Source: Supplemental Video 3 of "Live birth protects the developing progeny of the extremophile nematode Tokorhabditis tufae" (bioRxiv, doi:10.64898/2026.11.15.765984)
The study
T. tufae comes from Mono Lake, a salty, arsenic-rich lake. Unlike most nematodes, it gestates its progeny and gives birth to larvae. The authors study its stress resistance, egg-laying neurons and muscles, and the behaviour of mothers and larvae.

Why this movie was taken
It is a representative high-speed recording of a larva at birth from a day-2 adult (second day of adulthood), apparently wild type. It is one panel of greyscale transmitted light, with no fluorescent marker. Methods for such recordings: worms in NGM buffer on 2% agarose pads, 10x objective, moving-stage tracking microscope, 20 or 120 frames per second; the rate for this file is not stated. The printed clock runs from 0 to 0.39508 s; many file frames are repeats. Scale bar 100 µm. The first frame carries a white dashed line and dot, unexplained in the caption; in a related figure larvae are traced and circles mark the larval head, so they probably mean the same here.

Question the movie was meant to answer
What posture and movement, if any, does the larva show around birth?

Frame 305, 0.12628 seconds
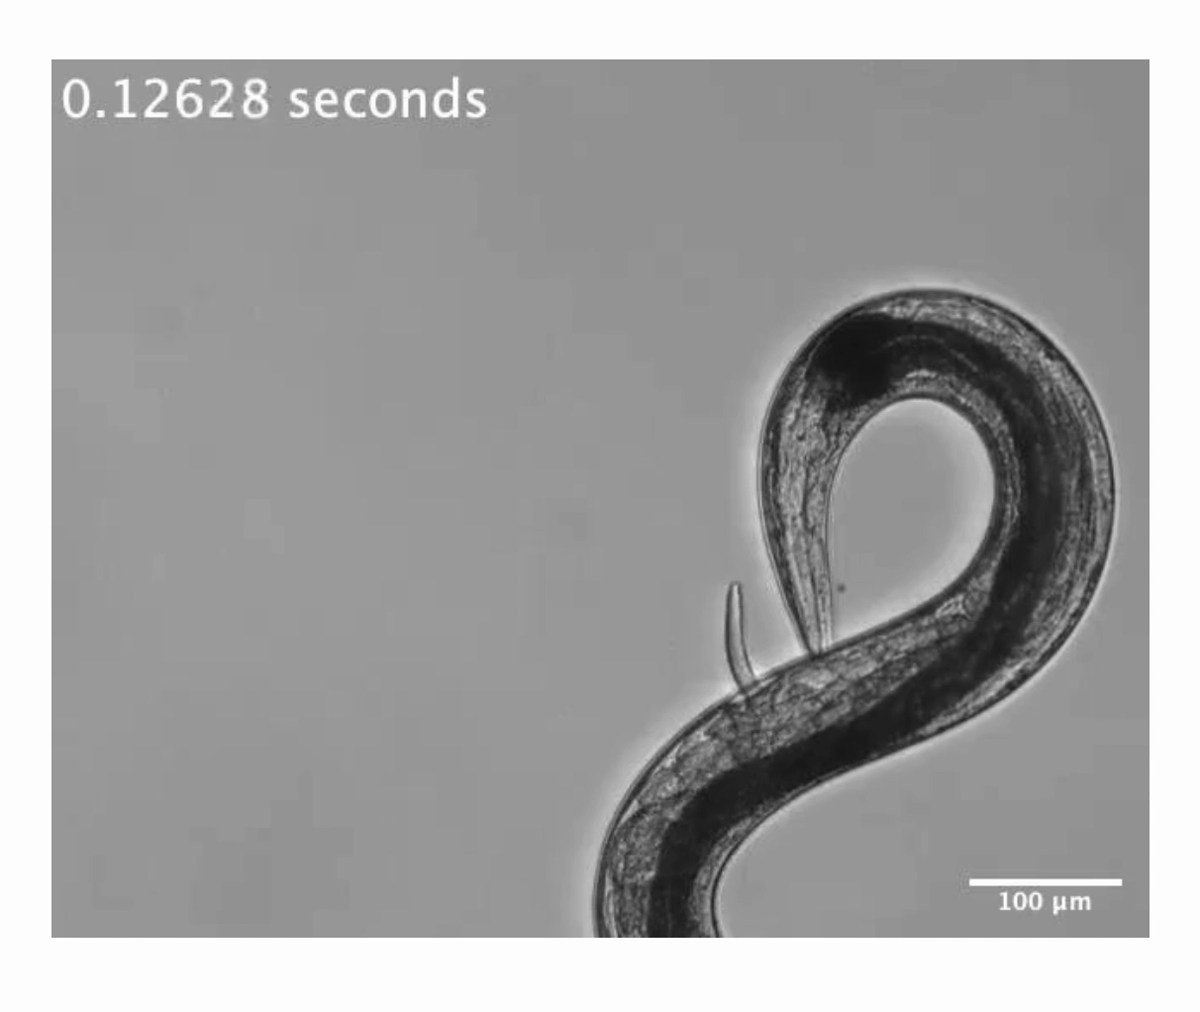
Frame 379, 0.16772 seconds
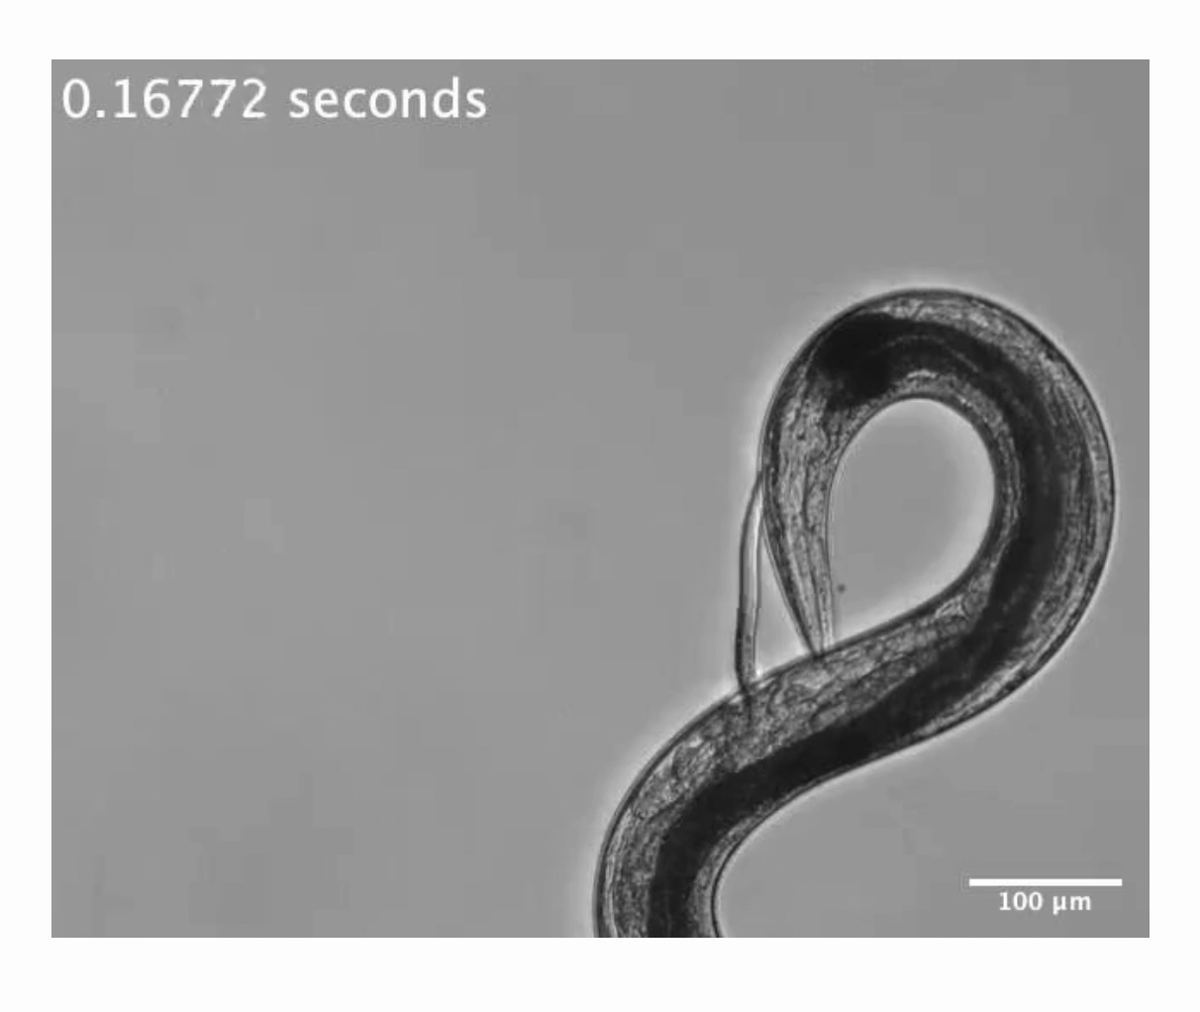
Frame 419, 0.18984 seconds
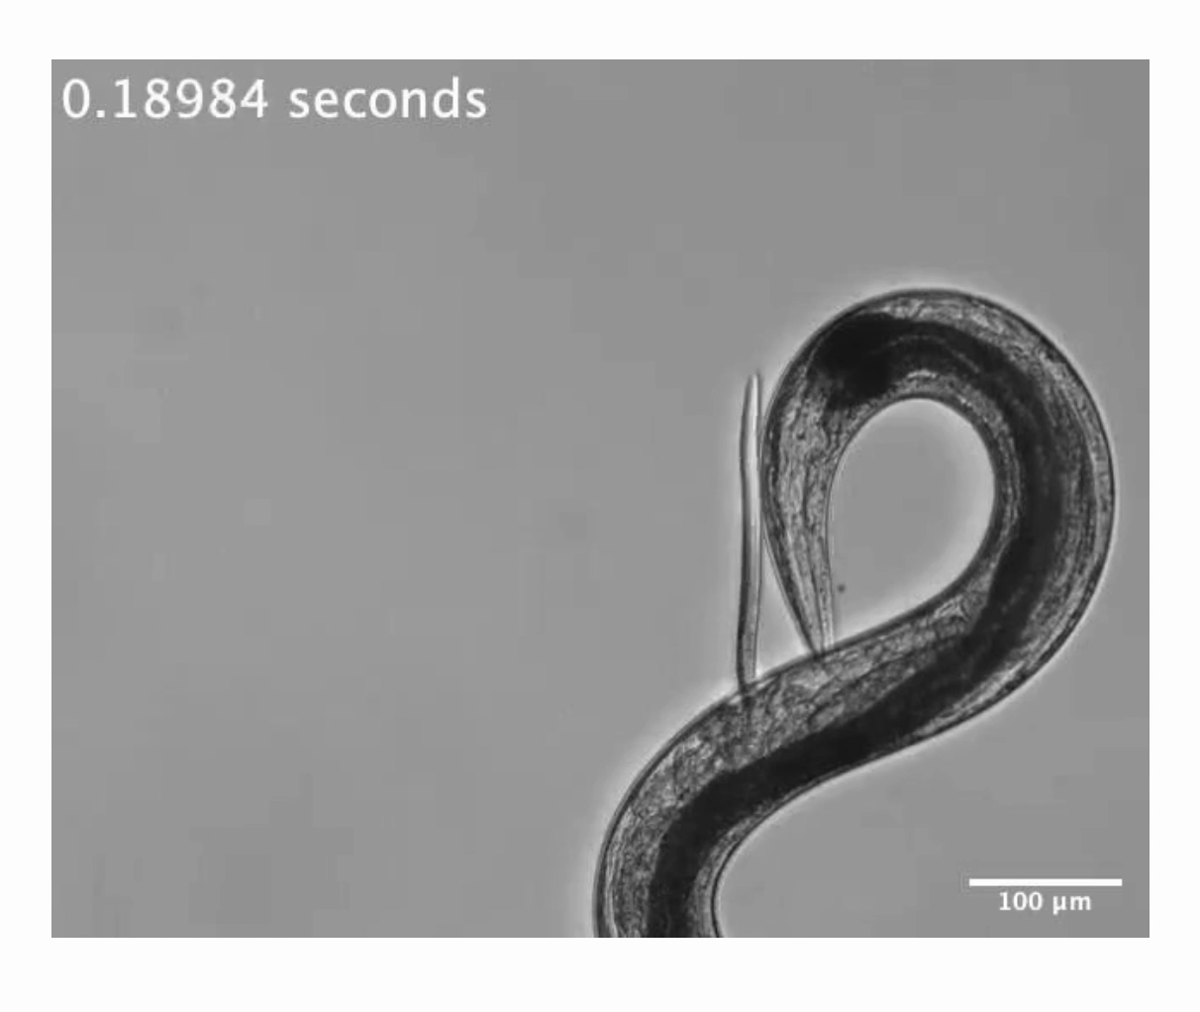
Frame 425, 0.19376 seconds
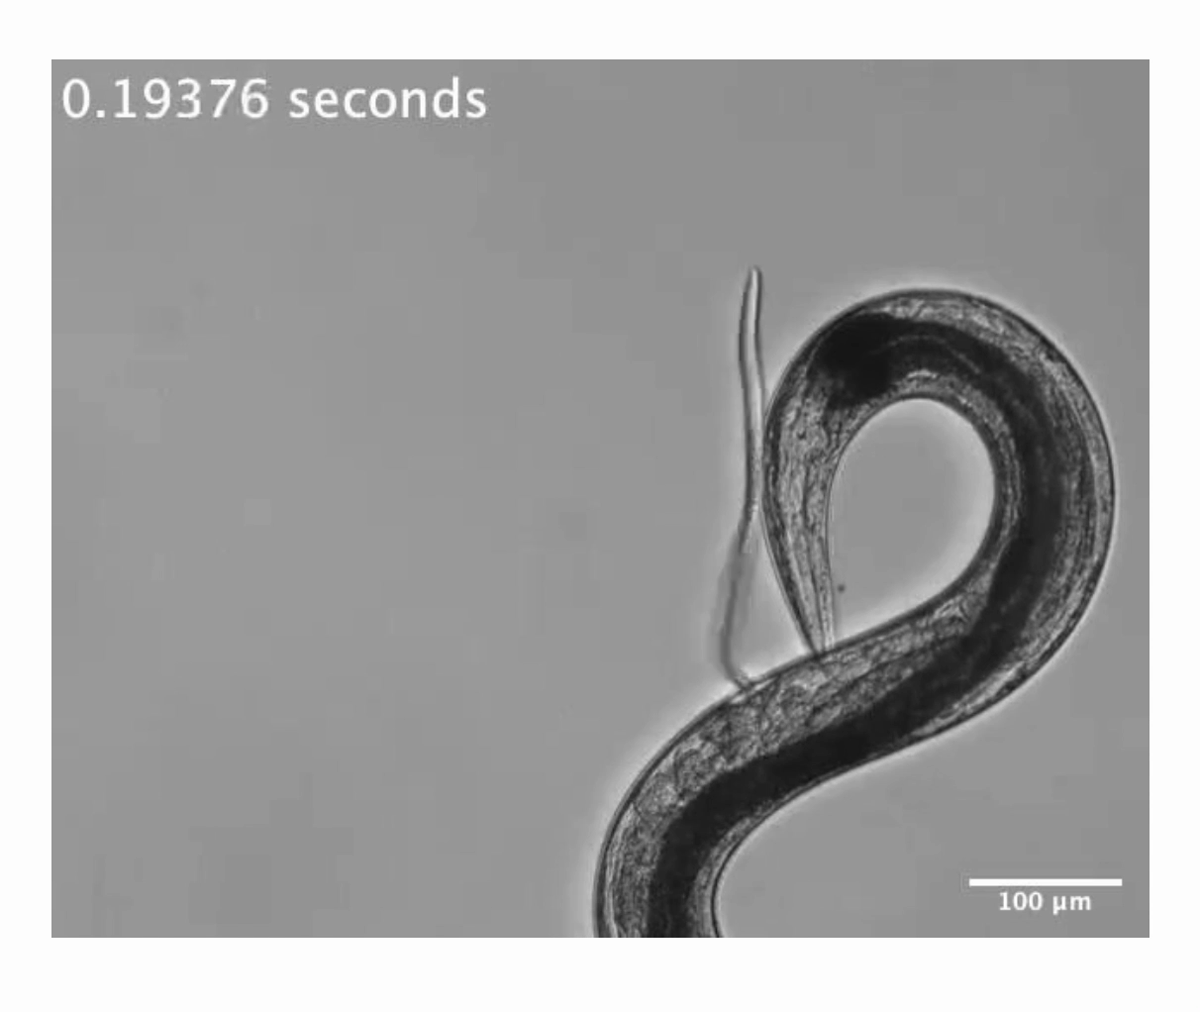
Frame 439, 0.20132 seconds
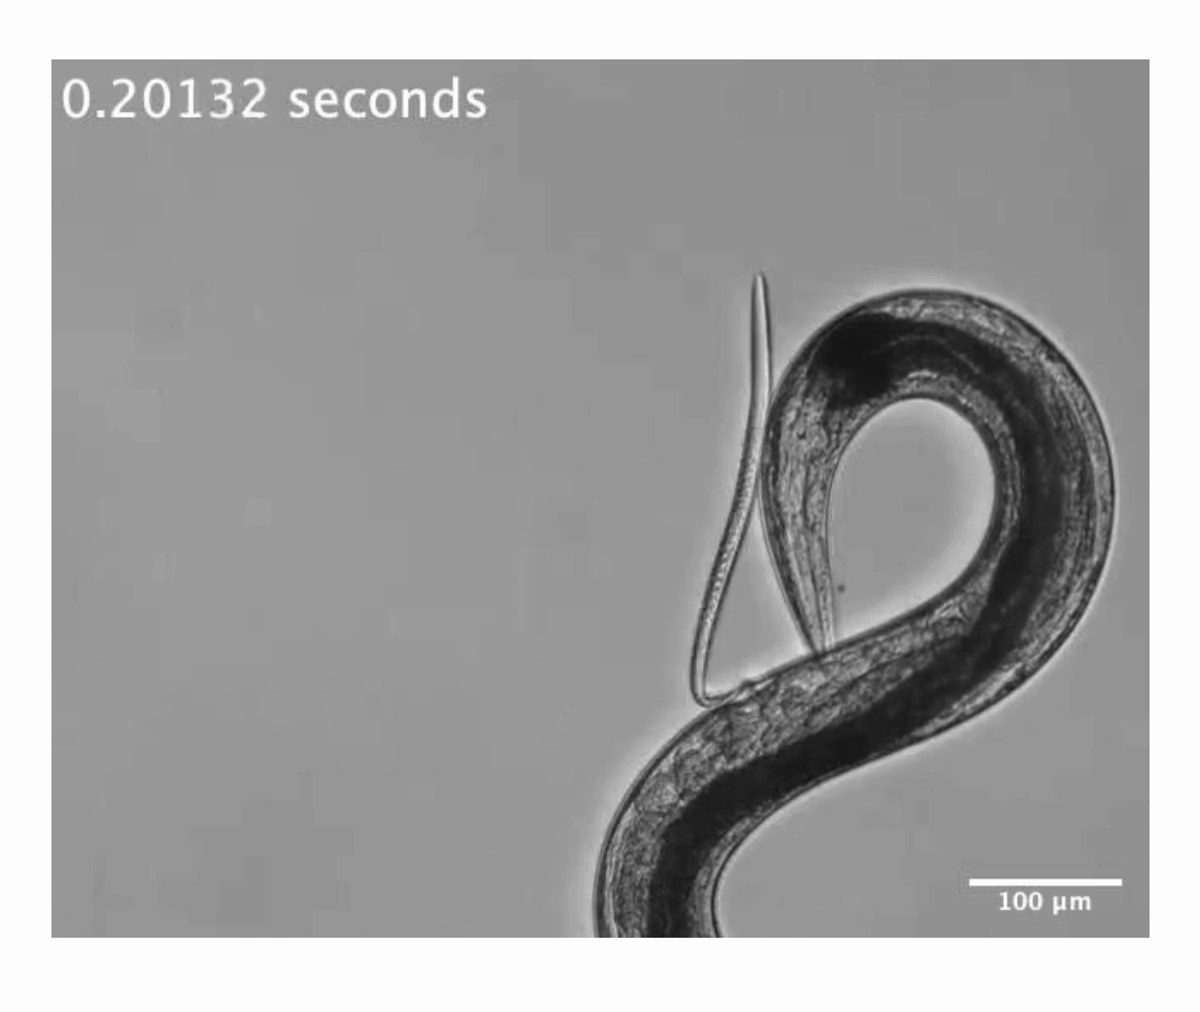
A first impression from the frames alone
Exit seems to have two phases: near-constant speed, then a surge over the last three exposures. Re-reading tip positions on the sheets, and assuming 120 fps as the roughly 8 ms steps suggest, the tip gains about 13-18 µm per exposure from its first appearance to about 168 ms (near 1.5-2 mm/s). The next three exposures then give about 20, 40 and 70 µm. This refines the note that exit speeds up throughout. A steady phase would fit a roughly constant drive against steady vulval friction. A sudden surge suggests a change of regime, such as the taper slipping through, a stored bend being released, or an active larval thrust. One birth cannot say which.

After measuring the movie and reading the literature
Newborn worm leaves slowly, then shoots out
In all three births of this live-bearing worm filmed finely enough to follow, including one from a dead mother and one of an uncoordinated mutant, the front third or so of the larva came out slowly and the rest several times faster, for a reason that was not tested.

The cause of the surge could not be tested here. It needs paralysed larvae, force measurement and faster recording of many births. What follows is a movement pattern, not a mechanism.

A Tokorhabditis tufae larva leaves its mother head first. The first reader proposed steady exit followed by a surge over three exposures. The numbers hold: exposed length grows by 11 to 17 µm per 8.3 ms exposure to about 145 µm, then by 26, 41 and 78 µm. The mother is still to within about a tenth of a pixel.

The wording needs repair. The early phase already accelerates slightly. The last short step comes when the head meets, or is hidden by, the mother's flank, so the first large step is partly catch-up. A line plus a smooth rise describes the track better than a sharp break. The surge leaves the tail at the vulva for about another 0.1 s.

Two other births are filmed finely enough to compare, and both agree. From a mother killed with SDS, the larva creeps out and then speeds up about fourfold, starting near 118-150 µm. In the uncoordinated mutant, the larva gains about 10 µm per kept image to 95 µm, then 47, 131 and 108 µm. That makes 3 of 3. Three coarser live births are weaker: two end faster on either time base, one with only two points, while video 2 does so per image but not per file frame. None of the three fixes where the rise begins.

So the late speed-up does not require a living mother, in one animal, or normal coordination, in one family. A live mother may speed the whole exit: about 5 frames against 115-120 in the same file. But this is one animal of each kind, and SDS may change the passage.

My first explanation, drag falling with the length still inside, failed when given a realistic body length. Taper alone also fits poorly: in the one larva measured, the surge comes after the widest part with only about 10% narrowing. Another fall in resistance, a growing larval push and release of the stored bend all remain. Dropped camera frames are not excluded in the main file, though the repeats argue against them.

The paper shows posture, vulval opening, stills of a birth, body lengths and birth rates, including from killed mothers. I found no exit speed there or in the papers searched. What is left as new is the speed profile and its repeat in the killed-mother and mutant births.

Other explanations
1. Active larval push growing late in exit (about 30%). For: the killed mother's larva undulates outside while its rate rises from 1.3 to 5.4 µm per file frame; a free front half might gain purchase. Against: the main larva shows no clear travelling wave before its surge, and the Unc larva, with poor coordination, also surges, though Unc larvae still move.
2. Release of the bend stored in the S posture (about 20%). For: larva starts S-shaped and the rear half swings sideways at frames 435-451. Against: no force measured; the killed-mother surge is spread over about 30 file frames, slow for pure recoil.
3. Widest part slipping through, alone (about 5%). Widest at 87-104 µm from the tip, 11.8 µm; still 10.4-10.9 µm at 152-185 µm (one larva). The large steps start later, after only about 10% narrowing. The 95-140 µm Unc onset is closer to this, so not excluded.
4. Maternal squeeze or sphincter opening (about 4% as sole cause). Surge persists in 1 of 1 killed mother. A live mother may set overall speed: about 5 file frames live against about 115-120 killed in one file, one animal each; SDS may also change the passage.
5. Dropped raw frames (about 1%). Not excluded in the main file; slow-then-fast shape repeats in separate recordings.

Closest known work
Nearest: the source preprint 10.64898/2026.11.15.765984 (opened). Same: these births, S posture, birth from killed mothers, both partners contribute. Left as new: the exposed-length profile over time and its repeat in the killed-mother and Unc births.
PMC8363662 (opened, passages): T. tufae as obligately live-bearing, birth rate; passages found give no birth movement.
PMC10325857 (opened, passages): embryo growth; passages found give no exit speed.
PMC11722301, PMC12633729 (openings only): osmolarity and a biophysical route in C. elegans egg laying; no larval tracks.
PMC6603047 (opening only): filarial larvae moving through tissue; different setting.
Six searches found no speed profile of a nematode larva leaving the vulva; open-access titles and abstracts only.

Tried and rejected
- Drag proportional to length inside: my first preferred model; rejected with realistic body length.
- Sharp break: no better than a smooth rise. In the killed mother a broken line (111) is worse than cubic or line-then-acceleration (both 97.4).
- Constant early speed: rejected.
- Drift: rejected.
- Blur as speedometer: failed; tip edge width does not rise with speed, and blur or defocus of the rear half at frame 435 could not be separated.
- Video 2: 54, 120, 153 µm per image rises, but 27, 120, 77 µm per file frame does not keep rising; its last step is a lower bound because the larva is already out.
- First killed-mother trace leaked into the mother; redone with a mask.
- Width of 2.3 µm at 136 µm: failed edge pick, ignored.
- Live-birth and Unc lengths are hand-read polylines.

